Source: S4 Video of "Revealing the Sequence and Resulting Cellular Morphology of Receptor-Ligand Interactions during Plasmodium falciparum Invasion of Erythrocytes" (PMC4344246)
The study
The authors film live blood-stage malaria parasites in culture with human erythrocytes. They block individual parasite ligand-host receptor interactions by gene deletion, enzymes, antibodies, peptides or small molecules, and examine what merozoites and erythrocytes do.

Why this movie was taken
It is the example for one of four parasite lines compared without inhibitors, before the blocking experiments. The line is W2mef ΔEBA175, which is W2mef with the gene for the erythrocyte-binding ligand EBA175 deleted. Late schizonts (erythrocytes filled with mature parasites) were watched until they looked ready to rupture and release merozoites. Single greyscale brightfield panel, no fluorescent marker; settled erythrocyte monolayer at 37 °C. Captured at 4 frames per second; printed clock, apparently min:s, reads 00:10 to 01:30 in the first and last usable frames. Coloured arrows may mark individual merozoites, as in Video 1 (unsure). No scale bar stated.

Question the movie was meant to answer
How do merozoites lacking EBA175 interact with surrounding erythrocytes after release, what happens to the contacted cells, and with what timing?

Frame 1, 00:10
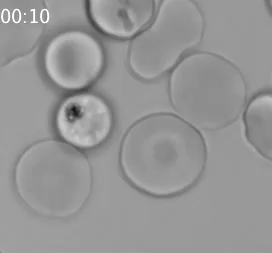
An infected erythrocyte sits among uninfected ones, holding a late W2mef ΔEBA175 schizont about to finish its cycle. It is intact and nearly spherical, and its granular contents are probably tightly packed merozoites. The dense off-centre clump is haemozoin, the crystallised haem left from digested haemoglobin. Its rounding fits the swelling known to precede egress, though no membrane has broken and no merozoite is free.

In other work, parasite proteases break the vacuole and then the host membrane, scattering merozoites that stay invasive for only minutes. A merozoite attaches, deforms the erythrocyte and turns its apical end inward. Rh5 binds basigin, AMA1–RON2 forms the tight junction, and an actin-myosin motor drives entry. The host often then shrinks into a spiky echinocyte.

EBA175 normally binds sialic acid-bearing glycophorin A in the early, deforming phase. Without it, other EBA and Rh ligands must carry that step; W2mef is known to compensate by using Rh4 with complement receptor 1. The movie tests whether deformation, entry and echinocytosis still occur, and when.

The potential targets are close: two erythrocytes touch the schizont and a discocyte lies just beside it. Most have smooth outlines, giving a baseline, but the small spherical neighbour and the folded cells were already misshapen before any merozoite contact.

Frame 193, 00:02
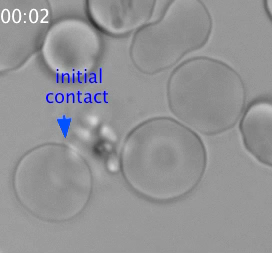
The schizont has ruptured and its merozoites are reaching new hosts. The printed clock counts down to egress and then up, so 00:10 was ten seconds before rupture. Through that countdown the host cell kept its size and spherical outline, with only slight shifts of its contents. By two seconds after zero its outline is gone, and bright merozoites lie scattered around the freed haemozoin, which has been displaced from the old cell's site. Such an abrupt release fits stored tension and elastic recoil of a protease-weakened host membrane, as described in other work.

The marked merozoite makes "initial contact" with the erythrocyte that had been touching the schizont; being so close probably made the encounter quick. Another lies against or just beside the discocyte. Both erythrocytes keep smooth outlines, so deformation has not visibly begun. Losing EBA175 has not prevented egress or first contact, as expected if its role comes later. The small spherical neighbour had drifted off the schizont before rupture.

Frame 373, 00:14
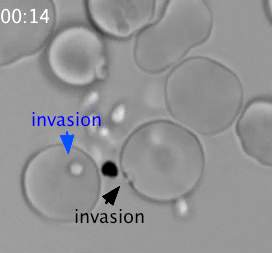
Two merozoites lacking EBA175 have deformed their hosts and, by the movie's annotations, begun invading. Both contacted erythrocytes buckle by 00:04 and are deeply creased at 00:06. The discocyte recovers by about 00:08 and the other cell by 00:12, so the membranes bend elastically rather than rupture. Strong deformation therefore does not require EBA175 here; other EBA or Rh ligands, probably including Rh4 binding complement receptor 1, may supply the adhesion.

At the discocyte's rim, the merozoite is outside at 00:10, pinched at 00:12 and reduced to a faint body between two dark points at 00:14. Those points probably mark the edges of the tight junction, through which the parasite's actin-myosin motor pulls it. The other merozoite enters through its host's face, so its depth cannot be judged.

Another merozoite touches the discocyte, and the small spherical neighbour's edge is now indented, probably by one too. Neither invading host has become spiky.

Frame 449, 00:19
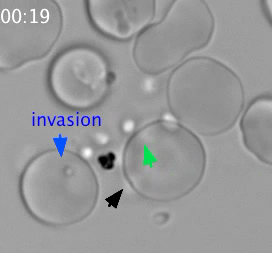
The merozoite at the discocyte's rim appears to finish entering. The two dark points at its entry site draw together into one smudge by 00:16, the "invasion" label is gone by 00:18, and the rim looks smooth at 00:19. This supports the tight-junction reading: a ring closing behind the parasite, probably sealing it inside a vacuole. Annotated entry lasted about eight seconds, without EBA175.

The other invader is still labelled. Its profile on the host's face shrinks steadily to a faint ring, probably as it sinks inward, although a focus shift near 00:19 exaggerates the fading.

The small spherical neighbour reacts most abruptly. Two merozoites sit at its edge by 00:18, then within a fraction of a second it folds inward and turns, leaving creases across its face and a dark body, probably a merozoite, in profile at the rim. Entry there is unclear.

The merozoite on the discocyte's far edge lets go only after drawing the rim into a small point, which springs back by 00:19. Attachment was strong enough to pull membrane, yet did not commit that parasite. Another merozoite makes "initial contact" at the discocyte's rim and one lodges between it and its neighbour. Neither invaded host is spiky yet, so any echinocytosis must follow entry by a delay.

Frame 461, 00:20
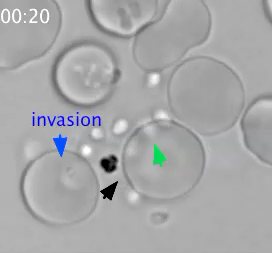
The merozoite entering through its host's face has sunk further, because the ring at its entry site fades while the "invasion" label remains. Closure is therefore not established. A pale, parasite-sized body also appears just beside the ring. It is set apart from the entry site, so it is more likely another merozoite lying above or below the cell than the invader inside, and the focus is still shifting, which could expose it without its moving.

Two similar pale patches have appeared inside the discocyte's rim, near the marked sites. One may be the parasite that entered earlier, but parasites lying above or below the membrane would look much the same.

The other merozoites are still sampling hosts. One free parasite reaches, or nearly reaches, the bilobed erythrocyte, which does not buckle, so this is at most a first contact. Another sharpens into view beside the discocyte's lower rim. Both invaded hosts stay smooth-edged, so no echinocytosis has begun.

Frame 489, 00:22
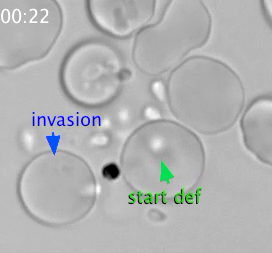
Merozoites are creeping over host surfaces before committing, and one has begun deforming the already invaded discocyte. A bright body moves from the discocyte's margin onto its face and sharpens as the annotation reads "start def". The outline stays smooth, so any bend is probably still a shallow dimple beneath the parasite. Prior invasion therefore has not stopped the host from binding a second merozoite lacking EBA175.

The pale body in the other invaded host crosses its face to the rim in about two seconds, leaving the entry ring behind and brightening as it straddles the edge. This shows it is a separate merozoite moving over or under the cell. The ring is now barely visible and still labelled "invasion".

The small spherical neighbour stays creased around its attached dark body, probably a merozoite, rather than springing smooth as the first two hosts did. The parasite near the bilobed cell moves off toward the round erythrocyte beside it, so that encounter did not commit it. Neither invaded host is spiky.

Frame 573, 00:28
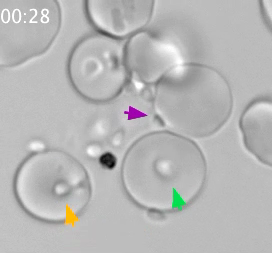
Merozoites lacking EBA175 are now deforming several hosts at once, with very different force. The round erythrocyte beside the bilobed cell buckles within about a second of "start def" at 00:23, stays deeply creased around its parasite at 00:25, and is smooth again by 00:27 except where the parasite sits. The parasite lies flattened against the rim, so adhesion has outlasted deformation, but entry isn't visible. The discocyte gains only a dark halo around its second merozoite, probably a shallow dimple.

In the first-contacted host, the "invasion" label is gone by 00:25, about 11 seconds after it appeared; the faint entry site fits completion, though I cannot see closure. The merozoite that crept to its rim is marked "initial contact" at 00:24 and "start def" at 00:26, then presses the cell sharply inward, so earlier invasion has not abolished deformability. Another merozoite settles on the same cell's rim at 00:27.

The parasite that left the discocyte's far edge is in contact again from 00:26. The bilobed cell also distorts abruptly, with merozoites clustered where it meets its neighbours. They may be pulling its membrane, or the recoiling round cell may be pushing it. No host is spiky yet.

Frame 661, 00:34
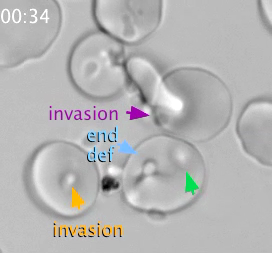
Two more merozoites lacking EBA175 move from deformation to entry, and one of them is a second invader in an already parasitised cell. The first-contacted host folds almost in half at 00:29 and is round by 00:31. The crease runs between the marked parasite on its face and another pressed into its rim, so both probably contribute force. Only the marked one proceeds: it is labelled "invasion" at 00:32, and the bright body then shrinks as if sinking in. The rim parasite comes away from 00:30 without entering.

The round erythrocyte's parasite waits longer, from "end def" at 00:30 to "invasion" at 00:34, when a pale bulge shows just inside the rim. Known work places Rh5–basigin binding and then AMA1–RON2 junction assembly in such a pause; neither is visible here.

The discocyte is seized by a new merozoite, which notches its margin at 00:29 and is wrapped by membrane at 00:30. The outline rebounds, but creases still radiate from the parasite at "end def". The earlier one shifts rimward, perhaps carried by the folding host.

The bilobed cell has probably tipped onto its edge. The discocyte, invaded about 16 seconds ago, still lacks spikes.

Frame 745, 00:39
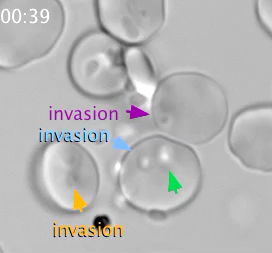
Three merozoites lacking EBA175 are now annotated as invading three different hosts. On the discocyte, the creases around its newest parasite relax by 00:35, leaving one bright body on a smooth face. "Invasion" follows at 00:36, only about two seconds after "end def", and the body shrinks and dims by 00:39, as expected if it is sinking through the membrane. The earlier parasite beside it shifts and blurs in and out of focus. It has received neither an "end def" nor an "invasion" label since "start def" at 00:21, so it is still in the deforming stage although it arrived first.

In the first-contacted host, the second invader fades to a dim patch by 00:38, suggesting entry is nearly complete. That cell also looks narrower, either from tilting or from an early shape change.

The bilobed cell slides off the round erythrocyte, exposing a small ring with a dark centre just inside its rim from 00:37, probably the entry site. The host stays smooth during entry. The discocyte, first invaded about 21 seconds ago, still lacks spikes.

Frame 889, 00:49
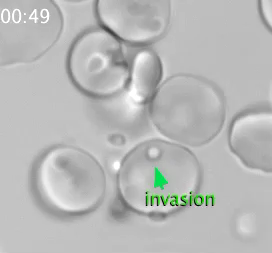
Three entries appear to finish in quick succession while another merozoite starts on the already occupied discocyte. The "invasion" labels drop from the first-contacted host by 00:42, the round erythrocyte by 00:44 and the discocyte by 00:46. Each entry therefore lasts about 10 to 11 seconds without EBA175, suggesting the junction and motor work at a similar pace in each host. The bodies and entry ring fade, but closure isn't resolved.

Meanwhile the discocyte folds deeply by 00:41 around what appears to be its older parasite, and is smooth again at "end def" near 00:43. By annotation that parasite has been deforming its host for about 22 seconds, mostly as a shallow dimple with one late, strong bout. It reaches "invasion" by 00:48, still bright and round at 00:49, so little has entered. The roughly five-second pause is probably apical attachment and junction assembly.

The first-contacted host looks broader again, so its narrowing was probably tilt. The merozoites at the discocyte's rim stay put without visibly deforming it. About 31 seconds after first entry, the discocyte remains spike-free.

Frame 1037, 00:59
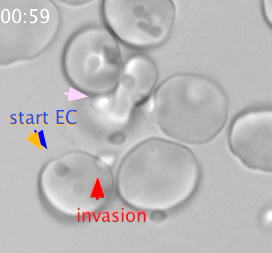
Two multiply invaded hosts are marked as beginning echinocytosis almost together. "Start EC" appears on the discocyte at 00:57 and on the first-contacted host at 00:58. For the discocyte that is about 40 seconds after its first entry label ended, 12 after the second and one after the third; for the other cell it is about 33 and 16 seconds. Every earlier invader's arrow marks each cell, so none can be singled out as trigger. Neither has spikes: the discocyte is only slightly oval and the other rim slightly angular. Other work links echinocytosis to rhoptry discharge rather than to entry itself (PMC8184214), so attached parasites could add to it.

The discocyte's latest invader shrinks to a trace by 00:54 and loses its label by 00:56, an entry of about eight seconds.

A third merozoite, earlier against the discocyte's rim, bridges both cells from 00:50, then stays with the first-contacted host. Annotated deformation lasts only from 00:53 to 00:55 without folding, yet "invasion" follows by 00:59, with the body seated at the rim. Strong buckling is therefore not essential for entry to begin here.

The bilobed cell twists open among clustered merozoites, one of them now marked, probably pulled by them or turning out of its tilt.

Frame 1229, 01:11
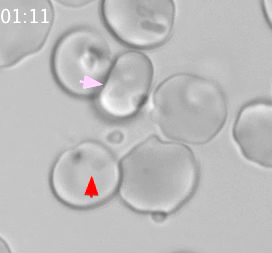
The discocyte's annotated echinocytosis becomes visible as a change of shape. Its outline flattens into facets from about 01:05, roughly eight seconds after "start EC", and by 01:11 a blunt point projects toward the round erythrocyte. Its projected area stays almost constant meanwhile, so the membrane is bending before the cell visibly shrinks. First entry ended about 47 seconds before the facets appeared and the latest about nine, so the trigger can't be assigned. An attached merozoite and neighbouring contact may distort parts of the rim. In other work, this response has been linked to calcium influx and loss of ions and water.

The first-contacted host becomes rounder but still lacks spikes, despite its own "start EC". Its third merozoite dwindles and loses its label by 01:03, an entry of about five seconds and the fastest so far.

The bilobed cell is invaded at its waist: "invasion" appears at 01:00, the parasite shrinks into the notch by 01:05, and the label ends at 01:11, about 11 seconds later. The waist fills into a smooth oval, probably through elastic recovery and some turning. A dark body persists at its opposite notch, so not every parasite has entered.

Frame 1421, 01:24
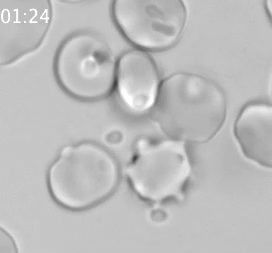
The discocyte has become an unmistakable echinocyte, confirming that the blunt point seen earlier began a whole-cell response. That point swells into a knob by 01:14, the rim scallops by 01:16, and spikes surround the cell by 01:22, including places without a visible merozoite. Its projected area falls by about a third, mostly between 01:19 and 01:22, and it pulls away from the first-contacted host. Calcium entry with salt and water loss, known from other work, would explain shrinkage with spiking. Full spiking comes about a minute after first entry, so EBA175 isn't needed for this response.

The merozoite on its far edge stays outside as the membrane retracts, ending beside a spike, so prolonged attachment hasn't brought entry.

The formerly bilobed cell is itself marked "start EC" from 01:16, only about five seconds after its entry label ended, though it is still a smooth oval. It swings against the round erythrocyte between 01:18 and 01:20; the ring now visible near its end is probably the notch merozoite turned face-on.

The first-contacted host, marked "start EC" earlier, has only a small knob where a dark body lay near its rim. This could be an early spicule or a parasite, and multiple entries haven't made it spike sooner.

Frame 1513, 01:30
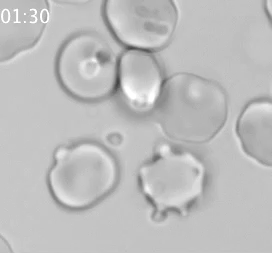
The echinocyte formed from the discocyte keeps its spikes while separating from its neighbours. Its contact with the round erythrocyte gives way around 01:29, leaving a clear gap by 01:30. Its projected area barely changes over these seconds, so the main contraction is over and drift, rather than further shrinkage, probably opens the gap. The lasting spikes suggest the underlying ion and water imbalance persists. The merozoite at its lower spike stays in place as the cell moves down onto it, shortening the link. It remains outside, so that closeness isn't entry.

The first-contacted host's knob swells steadily into a rounded bulge with a notched base. That outward growth favours an early membrane protrusion over a parasite, though an attached merozoite turning into profile is possible. The rest of its rim is smooth.

The oval cell, marked "start EC" about 14 seconds ago, also remains without spikes. Its ring flattens against its end with two dark points, probably a change of angle; without an annotation, entry isn't established.

The round erythrocyte remains spike-free about 46 seconds after its entry label ended. Parasites lacking EBA175 can therefore deform hosts, apparently enter and be followed by echinocytosis, but its onset varies widely.

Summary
A ruptured schizont releases merozoites that must find, bend and enter new erythrocytes within minutes. Here the W2mef ΔEBA175 schizont stayed rounded through the ten-second countdown, then burst within a fraction of a second, leaving haemozoin among free merozoites. The nearest hosts were contacted within seconds, buckled by 00:04–00:06 and sprang back by 00:12, as an elastic membrane skeleton would. After short pauses, merozoites were pinched at the rim or dwindled on the host's face. One entry site closed at about 00:16–00:18, probably a tight junction sealing. By the annotations, eight entries ended by 01:11: three each in the discocyte and first-contacted host, one each in the round and bilobed cells. Echinocytosis lagged. "Start EC" marked the discocyte at 00:57, the first-contacted host at 00:58 and the bilobed cell at 01:16. Only the discocyte spiked clearly: it was faceted from 01:05, spiked all round by 01:22, and lost about a third of its projected area. Known work links spiking to calcium influx and ion and water loss, neither visible here.

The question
Partly answered. Merozoites lacking EBA175 attached promptly, deformed hosts strongly (00:06, 00:25, 00:29) and apparently entered them (00:10–01:11). Annotated deformation lasted two to eight seconds in six cases and about 22 seconds, mostly weak, in one. Pauses before entry were about one to five seconds, and entry took roughly 5–11 seconds. Three hosts were marked as starting echinocytosis, about 40, 33 and 5 seconds after their first entry label ended; the round cell was not by 01:30. EBA175 is therefore not essential for these steps in this line. The companion parental W2mef movie shows the same sequence, with three labelled entries of roughly 8–16 seconds and one "start EC" about 19 seconds after entry. One rupture of each cannot show altered efficiency or timing, unlabelled brightfield rarely proves internalisation, and compensation by Rh4, known to rise in EBA175 knockouts (PMC3961354), remains an inference here.

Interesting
1. Two hosts took six of the eight entries. Proximity to the schizont is the simplest cause; higher receptor levels or easier reinvasion are possible. Confidence is high for the clustering, low for the cause. Test by mapping entries against distance and complement receptor 1 staining over many ruptures.

2. Entry number did not predict spiking. The discocyte and first-contacted host each had three annotated entries and "start EC" a second apart, yet only the discocyte spiked; the bilobed cell was marked five seconds after one entry, the round cell not within 46. Echinocytosis is thought to follow rhoptry discharge, independent of entry (PMC8184214), so attached parasites may add to the dose; host ion balance may set the response. Confidence is moderate, since the movie ends early. Test with calcium-dye-loaded erythrocytes, longer imaging and counted attachments.

3. Attachment and force were poor guides to entry. One merozoite was labelled entering after two seconds of weak deformation (00:53–00:59). Another pressed into a deeply folding host, then came away (00:27–00:30). A third drew the discocyte's rim into a point, let go by 00:19, touched again from 00:26 and stayed outside through spiking (01:30). The latter two may have been misoriented, exhausted or unable to form a junction. Confidence is moderate; out-of-plane bending could be missed. Test with fluorescent apical and RON markers in three-dimensional imaging.

